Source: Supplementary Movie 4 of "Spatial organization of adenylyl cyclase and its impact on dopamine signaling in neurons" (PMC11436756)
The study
The authors use cultured medium spiny neurons from the striatum of embryonic day 18 rats. They ask where in the cell different adenylyl cyclases, the enzymes that make cAMP, are located, and how location affects signalling through the cAMP-dependent kinase PKA after dopamine.

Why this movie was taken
It shows the response of the PKA activity sensor ExRai-AKAR2 in its untargeted form, not directed to any one compartment. Neurons were transfected with the sensor and imaged live at 37 °C by spinning disk confocal microscopy with 488 nm excitation. The single channel is shown in grey; brighter sensor signal means more PKA activity. 10 µM dopamine is added to the bath after a 1 min baseline. The movie description mentions no added adenylyl cyclase. The methods give one image every 20 s; the printed clock (read as min:s) runs from 00:00 to 31:00. Scale bar 50 µm.

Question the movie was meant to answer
Does PKA activity change in these neurons after dopamine, and if so, when and in which parts of the cell?

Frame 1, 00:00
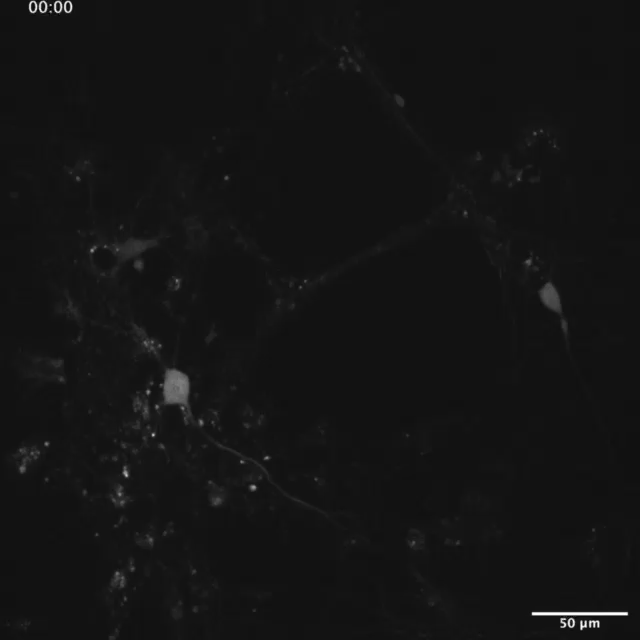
Medium spiny neurons turn dopamine into intracellular signals through G-protein-coupled receptors. From other work, D1 receptors act through Gs/Golf to stimulate adenylyl cyclase, mainly AC5 in striatum, whereas D2 receptors act through Gi/o to inhibit it. The cAMP produced frees PKA's catalytic subunits, which phosphorylate targets in the membrane, cytosol and nucleus; phosphodiesterases and phosphatases oppose this. ExRai-AKAR2 is itself a PKA substrate, and its phosphorylation raises emission under 488 nm excitation, so it reports the balance between kinase and phosphatase. The dopamine to be added at 1 min will test whether the endogenous cyclases can tip that balance, and whether soma and neurites respond together.

The neurons are now at unstimulated baseline. Two compact somata carry moderate sensor signal, one extending a long, thin neurite and the other a tapering process; a third, elongated cell is much dimmer. Signal fills the brighter soma almost evenly, with no dark nucleus, so the untargeted sensor probably occupies nucleus as well as cytoplasm. Differences between cells, or between soma and thin neurite, may reflect sensor expression and cell thickness rather than PKA activity, so each region must be compared with itself. The scattered bright puncta are probably autofluorescent debris or sensor aggregates, not sites of signalling.

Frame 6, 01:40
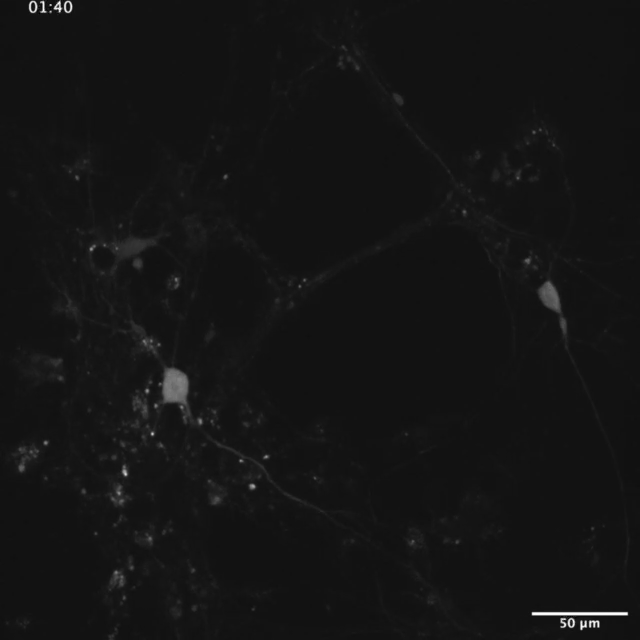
PKA activity begins to rise in the spindle-shaped neuron, in its process and its cell body together, with the process proportionally ahead. Signal in the long tapering process, now traceable for more than 100 µm, more than doubles above its local background between 01:20 and 01:40, and fine side branches appear. In the same interval its somatic cytoplasm gains about 40%, while its nucleus gains about 10%. The second bright neuron is only about 5% above baseline in cytoplasm and main process, and the dim elongated cell is unchanged.

Dopamine could produce this order within the cell. Thin processes have much membrane relative to cytosol, so receptor-coupled cyclases there can raise cAMP quickly, whereas a soma must fill a larger volume. Phosphodiesterases probably also hold back its spread.

Bright puncta hold steady, which argues against a focus shift. No process gains signal clearly before dopamine: up to 01:20 they stay at baseline apart from slight sharpening of the video, so the response starts between 20 and 40 s after the stated addition. One frame every 20 s cannot resolve how far process leads soma.

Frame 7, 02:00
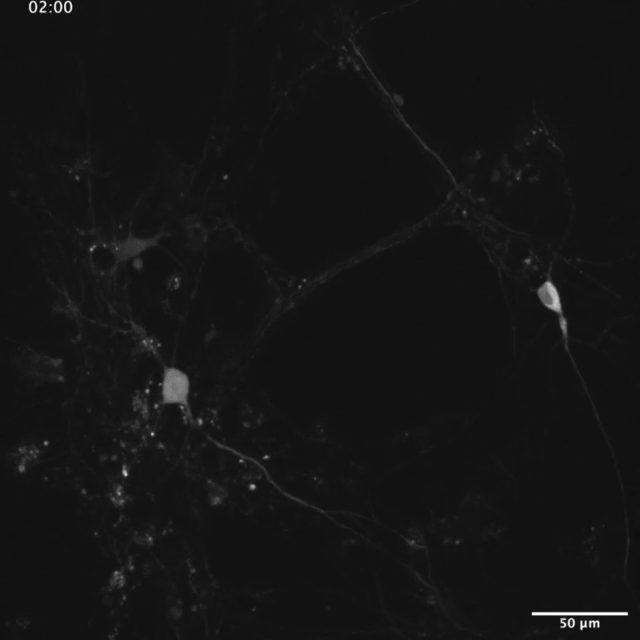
PKA now switches on strongly in the cell body of the spindle-shaped neuron, mainly in the cytoplasm. Within 20 s cytoplasmic signal climbs from about 1.4 to 2.9 times baseline, and the base of the tapering process brightens with it. The oval nucleus reaches only about 1.35 times, so it stands out as a darker island. The sensor filled this soma evenly beforehand, so the nucleus is probably lower in kinase activity rather than lacking sensor. Part of its small gain could be light from cytoplasm above and below it. In other cells, freed PKA catalytic subunits enter the nucleus slowly by diffusion, although a resident nuclear PKA pool is also described (PMC10788541).

Other cells are only starting. The second bright neuron's cytoplasm is about 15% and the dim elongated cell's about 20% above baseline, while fibres in one bundle are already brightening ahead of fibres alongside them. Neighbouring fibres that differ in timing suggest that each cell sets its own delay, perhaps through D1 receptor number or phosphodiesterase activity, rather than dopamine arriving late. Steady puncta argue against a focus shift.

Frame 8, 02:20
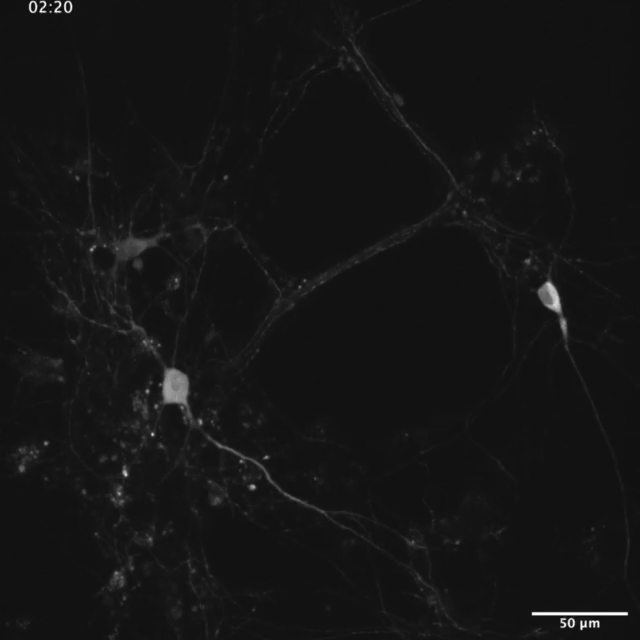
PKA activity now rises in two more cell bodies, the second bright neuron and the dim elongated cell, soon after the spindle-shaped neuron. The second neuron's cytoplasm reaches about 1.4 times baseline while its nucleus reaches about 1.15, so a round nucleus shows faintly in a soma that looked almost uniform at 02:00. The dim elongated cell responds more strongly for its own baseline: its cytoplasm nearly doubles, and a darker nucleus begins to show. Its dimness therefore reflects little sensor or little starting phosphorylation, not a weak response.

The second neuron's main process jumps ahead of its soma, with several times its baseline signal above background, and its fine dendrites and the branches around the dim cell become traceable. Within these cells neurites lead and cytoplasm follows by about one frame, as expected if thin processes build up cAMP fastest. The nuclei gain less, but whether they gain later cannot be told yet. Steady puncta argue against a focus shift. The spindle-shaped neuron's soma gains only a little after its sharp jump, so kinase and phosphatase may be nearing a new balance there, or its cytoplasmic sensor may be close to saturation.

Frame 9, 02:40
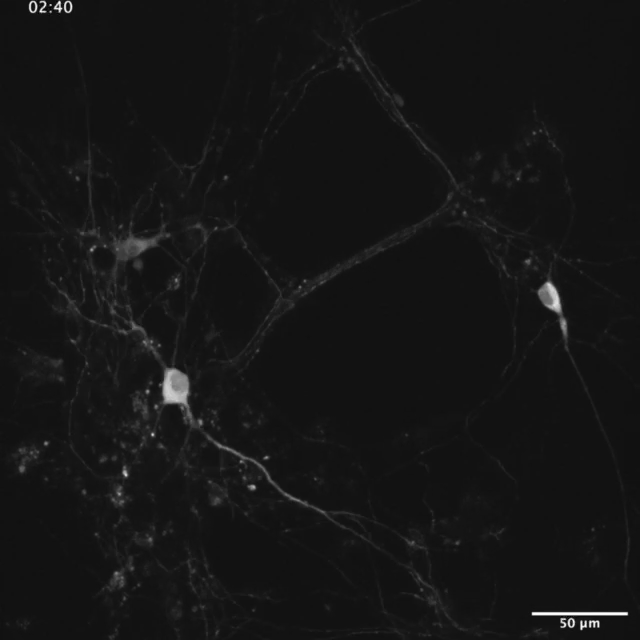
PKA activity climbs steeply in both later cell bodies. The second bright neuron's cytoplasm goes from about 1.4 to 1.9 times baseline in 20 s, almost evenly, while its nucleus goes only from about 1.15 to 1.25 and stands out with a crisp edge. Activity that is uniform across the soma but drops at the nuclear boundary suggests the envelope, rather than diffusion through cytosol, limits the spread. Freed catalytic subunits probably enter slowly, and phosphorylated sensor must also cross slowly, or mixing would blur this edge. Nuclear phosphatases could add to the difference.

The dim elongated cell follows the same sequence: its cytoplasm reaches about 2.6 times baseline, brightest where the soma tapers into its process, and a rounded darker nucleus is now plain. Branches around it sharpen too. Three cells therefore share one pattern, which makes a local artefact unlikely. The spindle-shaped neuron gains little more in its cytoplasm and its nucleus stays darker, consistent with its earlier start and approach to a plateau.

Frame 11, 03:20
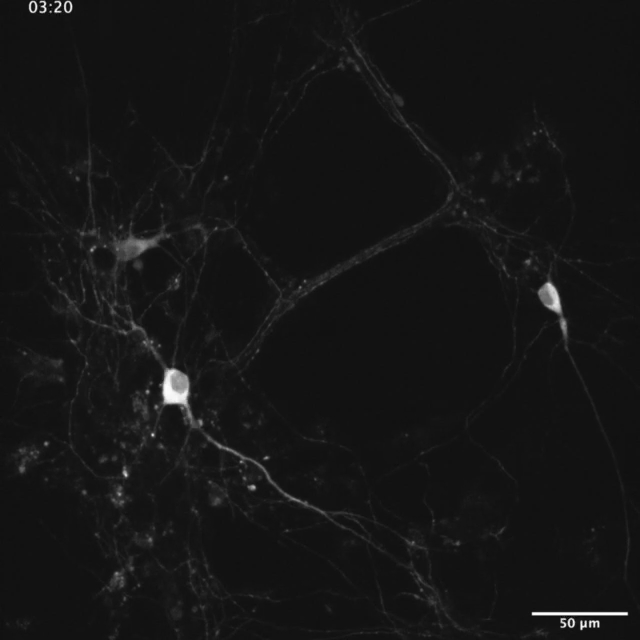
PKA activity is still building in the somatic cytoplasm of the second bright neuron and of the dim elongated cell, while the neurites level off. The second neuron's cytoplasm rises from about 1.9 to 2.5 times baseline by 03:20 and is nearly white on the display, with a few clipped areas; its main process gains little more. This fits thin neurites reaching their kinase–phosphatase balance early and the larger soma catching up. The dim elongated cell climbs from about 2.6 to 3.2 times its own baseline, as large a relative response as the spindle-shaped neuron's, with its nucleus still darker.

The nuclei rise too, but much less: to about 1.4 times baseline in the second neuron and nearly 1.6 in the spindle-shaped one. In the second neuron this gain keeps a nearly fixed share, about a quarter, of the cytoplasmic gain, so it could be light from cytoplasm above and below the nucleus as well as a small nuclear response. The spindle-shaped neuron otherwise holds a plateau more than a minute after its cytoplasm responded. Sustained cytoplasmic activity has not yet brought either nucleus near its cytoplasm's relative rise.

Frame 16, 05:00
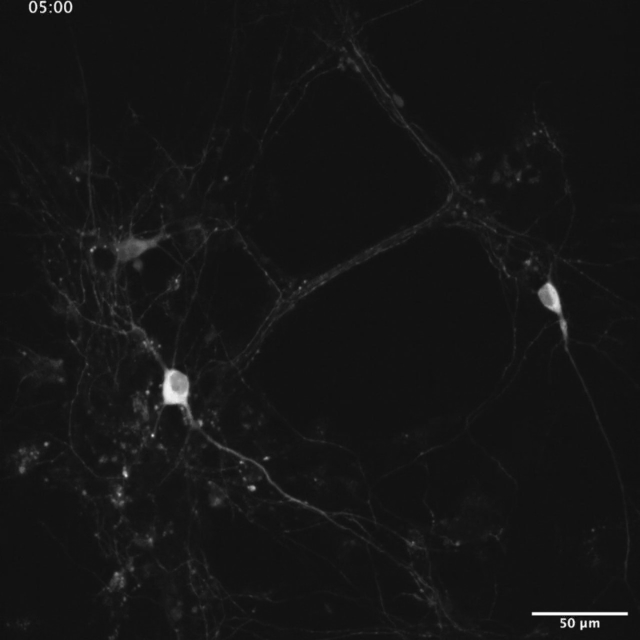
PKA activity has passed its peak in the second bright neuron and in the dim elongated cell, at about 03:20–03:40, but not clearly in the spindle-shaped neuron. The dim cell falls faster: its cytoplasm drops from about 3.2 to 2.5 times baseline by 05:00, and the second neuron's from about 2.5 to 2.3. The second neuron's main process has already lost about half of its gain, and its finer dendrites about a quarter, so processes lead the decline as they led the rise. The spindle-shaped neuron keeps nearly all of its cytoplasmic response and most of that in its long process.

Phosphatases are probably now removing phosphate from the sensor faster than PKA adds it in two of the three cells. With dopamine presumably still in the bath, cAMP could be falling through D1 receptor desensitization or through PKA's own feedback, which in other cells activates phosphodiesterases and inhibits AC5. Bleaching or defocus cannot easily explain a loss that spares the puncta and one neuron.

The second neuron's nucleus dims slightly along with its cytoplasm. The spindle-shaped neuron's nucleus instead holds or edges up, to about 1.6 times baseline.

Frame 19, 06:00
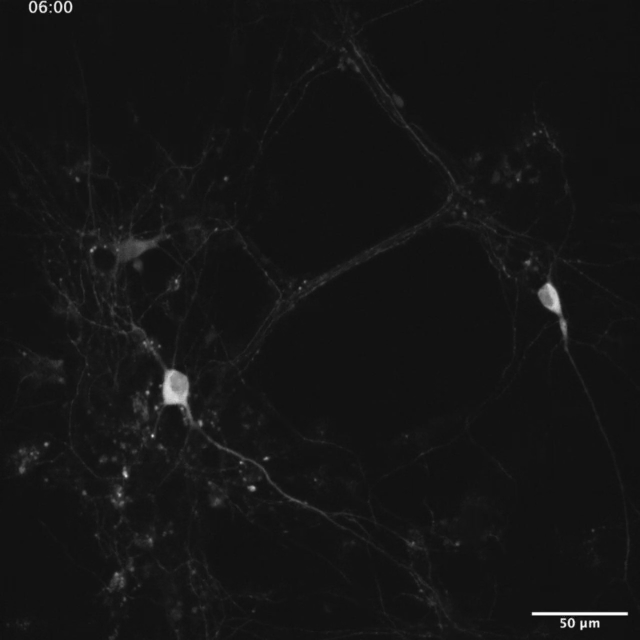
PKA activity keeps easing in the second bright neuron and the dim elongated cell. Between 05:00 and 06:00 cytoplasmic signal falls from about 2.3 to 2.0 times baseline in the second neuron and from about 2.5 to 2.0 in the dim cell, which has now lost more than half of its response; no region switches on anew. The second neuron's main process and dendrites fade further, and its main process keeps only about a third of its gain. The decline is shared by soma and neurites, so it probably reflects a cell-wide shift toward phosphatases as cAMP falls, rather than loss of signalling at one site.

The spindle-shaped neuron behaves differently: its cytoplasm stays above three times baseline and its long process keeps about four fifths of its gain. In striatal neurons PKA-phosphorylated DARPP-32 can inhibit phosphatase-1 and prolong such signals (PMC4596023), so a stronger brake on phosphatases is one possible reason.

The second neuron's nucleus dims slightly as its cytoplasm does, so its contrast shrinks without any nuclear gain. The spindle-shaped neuron's nucleus holds near 1.6 times baseline while its cytoplasm dims a little.

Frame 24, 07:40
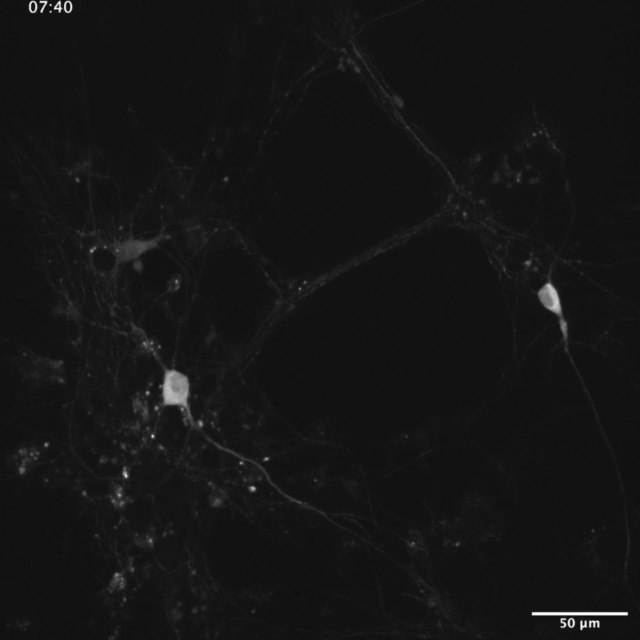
PKA activity falls back unevenly between cells as well as between compartments. By 07:40 many fine branches and the second bright neuron's dendrites keep only about a third of their gain, and its main process about a fifth, whereas its somatic cytoplasm keeps nearly half. The same high membrane-to-volume ratio that probably let processes respond first would let them follow falling cAMP quickly. Geometry is not the whole explanation, however: the dim elongated cell's soma has fallen as fast as the fine fibres, while the spindle-shaped neuron's long thin process keeps nearly four fifths of its gain. Each cell's receptors, phosphodiesterases or phosphatases probably matter as much. Puncta hold steady, so bleaching or defocus explains little of this.

The second neuron's nucleus now contrasts less with its cytoplasm because the cytoplasm dims faster; the nucleus itself also dims a little. A small darker spot inside it, perhaps a nucleolus that excludes sensor, was already faintly visible before dopamine. The spindle-shaped neuron's nucleus, by contrast, keeps edging up, to about 1.7 times baseline, while its cytoplasm slips. That opposite movement is the first hint of slow nuclear phosphorylation in this movie.

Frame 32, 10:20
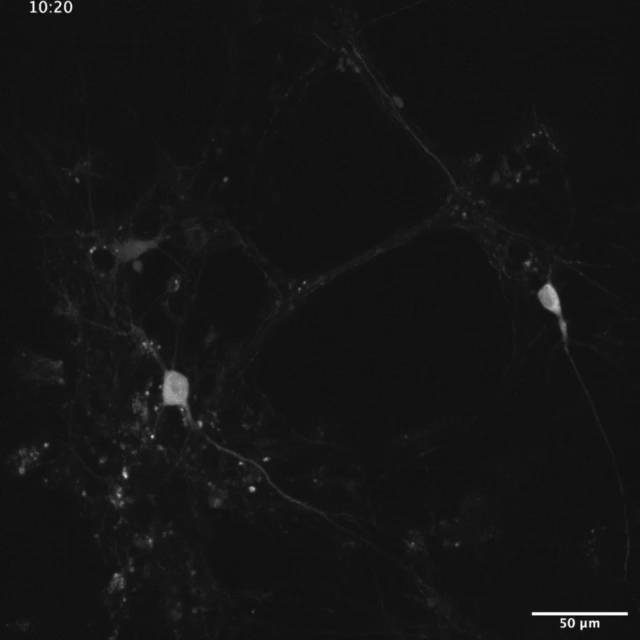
PKA activity approaches its low point in most neurites and in two of the three cell bodies. By 10:20 the second bright neuron's cytoplasm is down from about 1.7 to 1.5 times baseline, and the dim elongated cell's to about 1.4. Fine branches, dendrites and the second neuron's main process keep only about 10–20% of their gain. Puncta stay near their starting brightness, so falling PKA phosphorylation explains this better than bleaching or defocus.

The second neuron's nucleus and cytoplasm are now nearly equal, leaving mainly the small dark spot that may be a nucleolus. They meet because the cytoplasm dims; the nucleus also dims slightly, so this is not delayed nuclear activation.

The spindle-shaped neuron remains the exception. Its cytoplasm slips to about 2.7 times baseline and its long process keeps over half of its gain. Its nucleus holds at about 1.7 times and stays visibly darker, though the contrast softens. A nucleus that keeps its gain while its cytoplasm falls cannot be lit only by out-of-focus cytoplasm. Slow entry of catalytic subunits or phosphorylated sensor leaking across the envelope could each do this.

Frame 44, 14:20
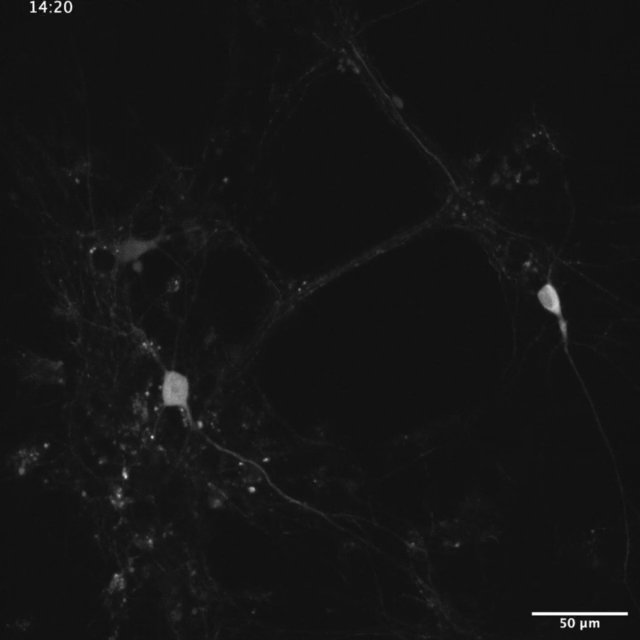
The decline in PKA activity bottoms out at about 12 min, and part of the signal then begins to return. The second bright neuron's cytoplasm settles at about 1.4 times baseline with its nucleus near 1.2, and the dim elongated cell's cytoplasm at about 1.4–1.5. Kinase and phosphatase are probably close to balance there.

From 12 to 14:20 fine fibres, dendrites and the bundles between clusters become clearer again; one bundle goes from about a fifth to two fifths of its earlier gain. The spindle-shaped neuron's cytoplasm also recovers, from about 2.7 to nearly 3 times baseline. A modest return of cAMP is possible. A small focus shift toward the fibres could do the same, although the puncta barely change, so I would not yet call this renewed signalling.

The spindle-shaped neuron's nucleus creeps up to about 1.8 times baseline, above its level at any earlier time, but remains darker than its recovering cytoplasm. Slow nuclear phosphorylation in this cell therefore gains support.

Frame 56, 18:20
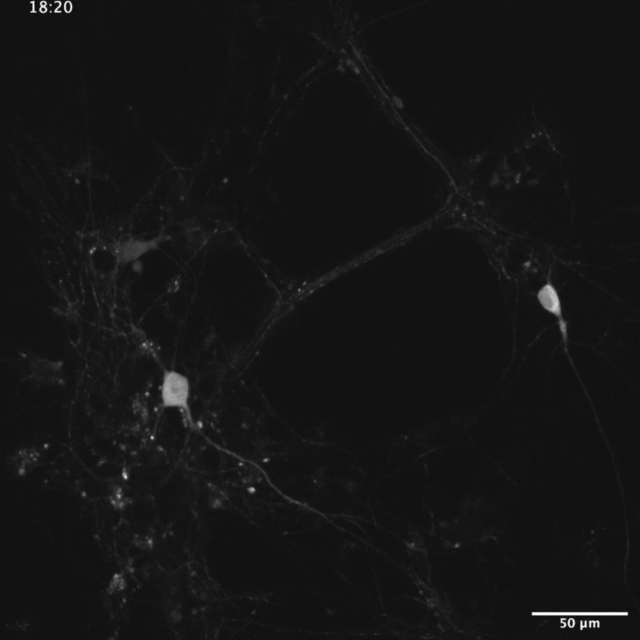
PKA signal makes a small, slow return over much of the culture, more than 17 minutes after dopamine. The second bright neuron's cytoplasm goes from about 1.4 to 1.5 times baseline and its nucleus rises slightly with it. Its dendrites recover to over a third of their earlier gain, the bundle between clusters to nearly two thirds, and its main process only slightly. The spindle-shaped neuron's cytoplasm holds at about 3 times baseline.

Recovering cAMP could do this as phosphodiesterase feedback relaxes. The return is not general, however: the dim elongated cell's soma stays flat, and the spindle-shaped neuron's long process fades slightly. That selectivity could mean that cells differ, or that the focal plane shifted slightly toward some fibres. Puncta hardly change, which does not settle it, so a second response remains unproven.

The spindle-shaped neuron's nucleus continues its own slow climb, from about 1.8 to 1.9 times baseline while its cytoplasm is flat. Slow arrival of catalytic subunits or of phosphorylated sensor fits this better than stray cytoplasmic light does.

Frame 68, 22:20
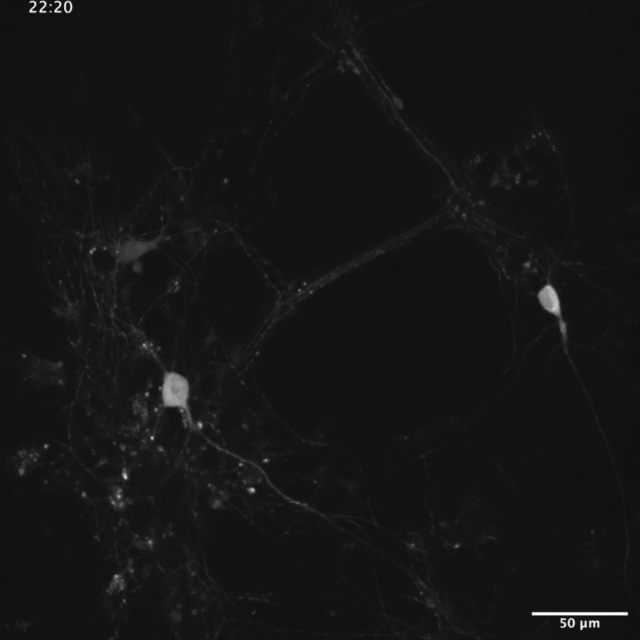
PKA activity stays near a steady state in all three responding cell bodies, more than 21 minutes after dopamine. From 18:20 to 22:20 the second bright neuron's cytoplasm holds at about 1.5 times baseline, with its nucleus nearly matching it around the small dark spot. The dim elongated cell holds at about 1.4–1.5 times and the spindle-shaped neuron's cytoplasm at about 2.9.

A flat signal need not mean the pathway is idle. The earlier decline shows that the sensor can lose most of its signal within minutes, probably by dephosphorylation, so signal still above a cell's own baseline probably reflects continuing PKA phosphorylation that balances it. Low residual cAMP production, from partly desensitized receptors or basal cyclase activity, could sustain this.

The partial return in the neurites has stopped: main processes and fine branches hold or fade slightly, and the spindle-shaped neuron's long process loses a little more. Puncta dim by about 5% as well, so bleaching or focus may account for these small losses. The spindle-shaped neuron's nucleus edges up against that trend, to nearly twice its baseline.

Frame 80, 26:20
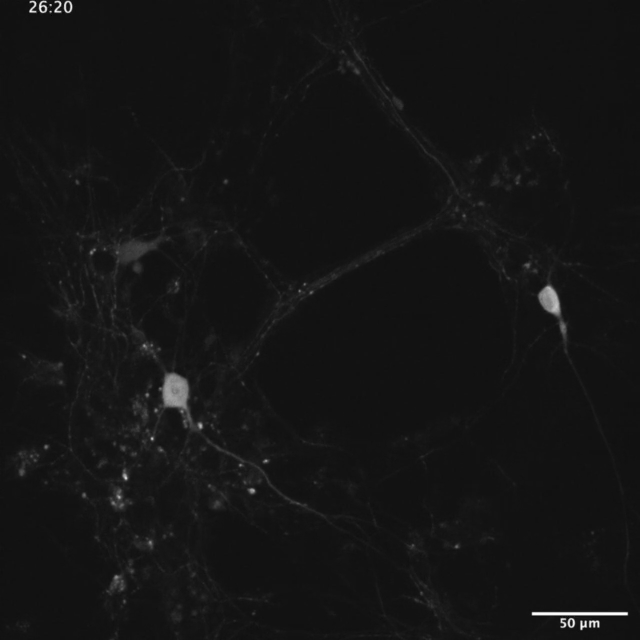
PKA activity remains near a steady state in the responding cell bodies, about 25 minutes after dopamine. From 22:20 to 26:20 cytoplasmic signal slips by only about 5% in the second bright neuron, the spindle-shaped neuron and the dim elongated cell. The puncta fade by a similar amount, so bleaching or focus could explain it. The neurites show no further response, and the spindle-shaped neuron's long process fades a little.

The spindle-shaped neuron's nucleus has stopped climbing, at about twice its own baseline against about 2.8 times in its cytoplasm, and still looks slightly darker. A slow rise that levels off over more than 20 minutes fits gradual entry of catalytic subunits; in other cells nuclear entry reached steady state 30–40 minutes after stimulation (PMC10788541). It has levelled off below the cytoplasm, so its nucleus may be held at a lower balance by phosphatases or by the inhibitor PKI, which binds catalytic subunits and carries them out of the nucleus (PMC7234811). Neither is visible here. The second neuron's nucleus stays near 1.2 times baseline.

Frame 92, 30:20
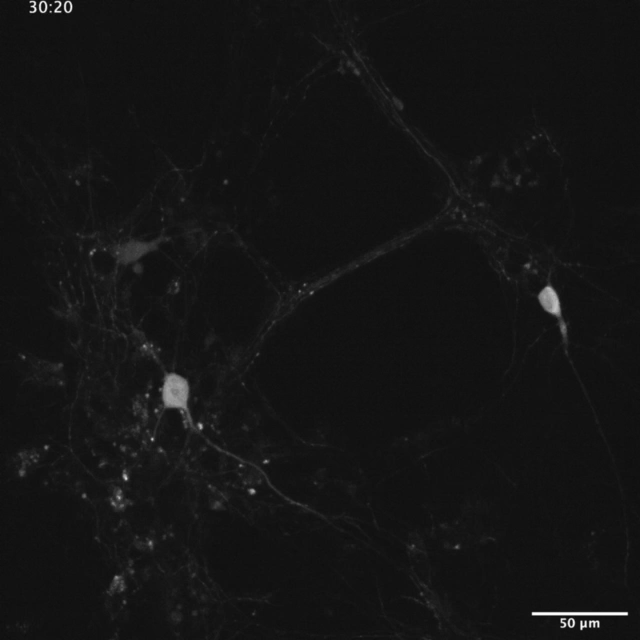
PKA activity shows no new change in the responding cells by about 29 minutes after dopamine. The second bright neuron's cytoplasm holds at about 1.4 times baseline, nearly matched by its nucleus in brightness. The dim elongated cell holds at about 1.3 times, and the spindle-shaped neuron at about 2.8 times in its cytoplasm and 2 in its slightly darker nucleus. The finest fibres and the spindle-shaped neuron's long process fade marginally, as the puncta do, so bleaching or focus could explain so small a loss.

Over the movie, then, dopamine is followed by a fast rise in three cells, in neurites first and then in somatic cytoplasm. Two cells and most fibres then lose most of it within about 8 minutes, while the spindle-shaped neuron keeps most of its response. Desensitized receptors and phosphodiesterase feedback probably limit the response. Dopamine may also be running low, since it oxidizes in warm medium. A nuclear rise is well supported in the spindle-shaped neuron, where it continued for about 20 minutes while the cytoplasm did not rise. In the other two cells it is smaller and harder to separate from cytoplasmic light.

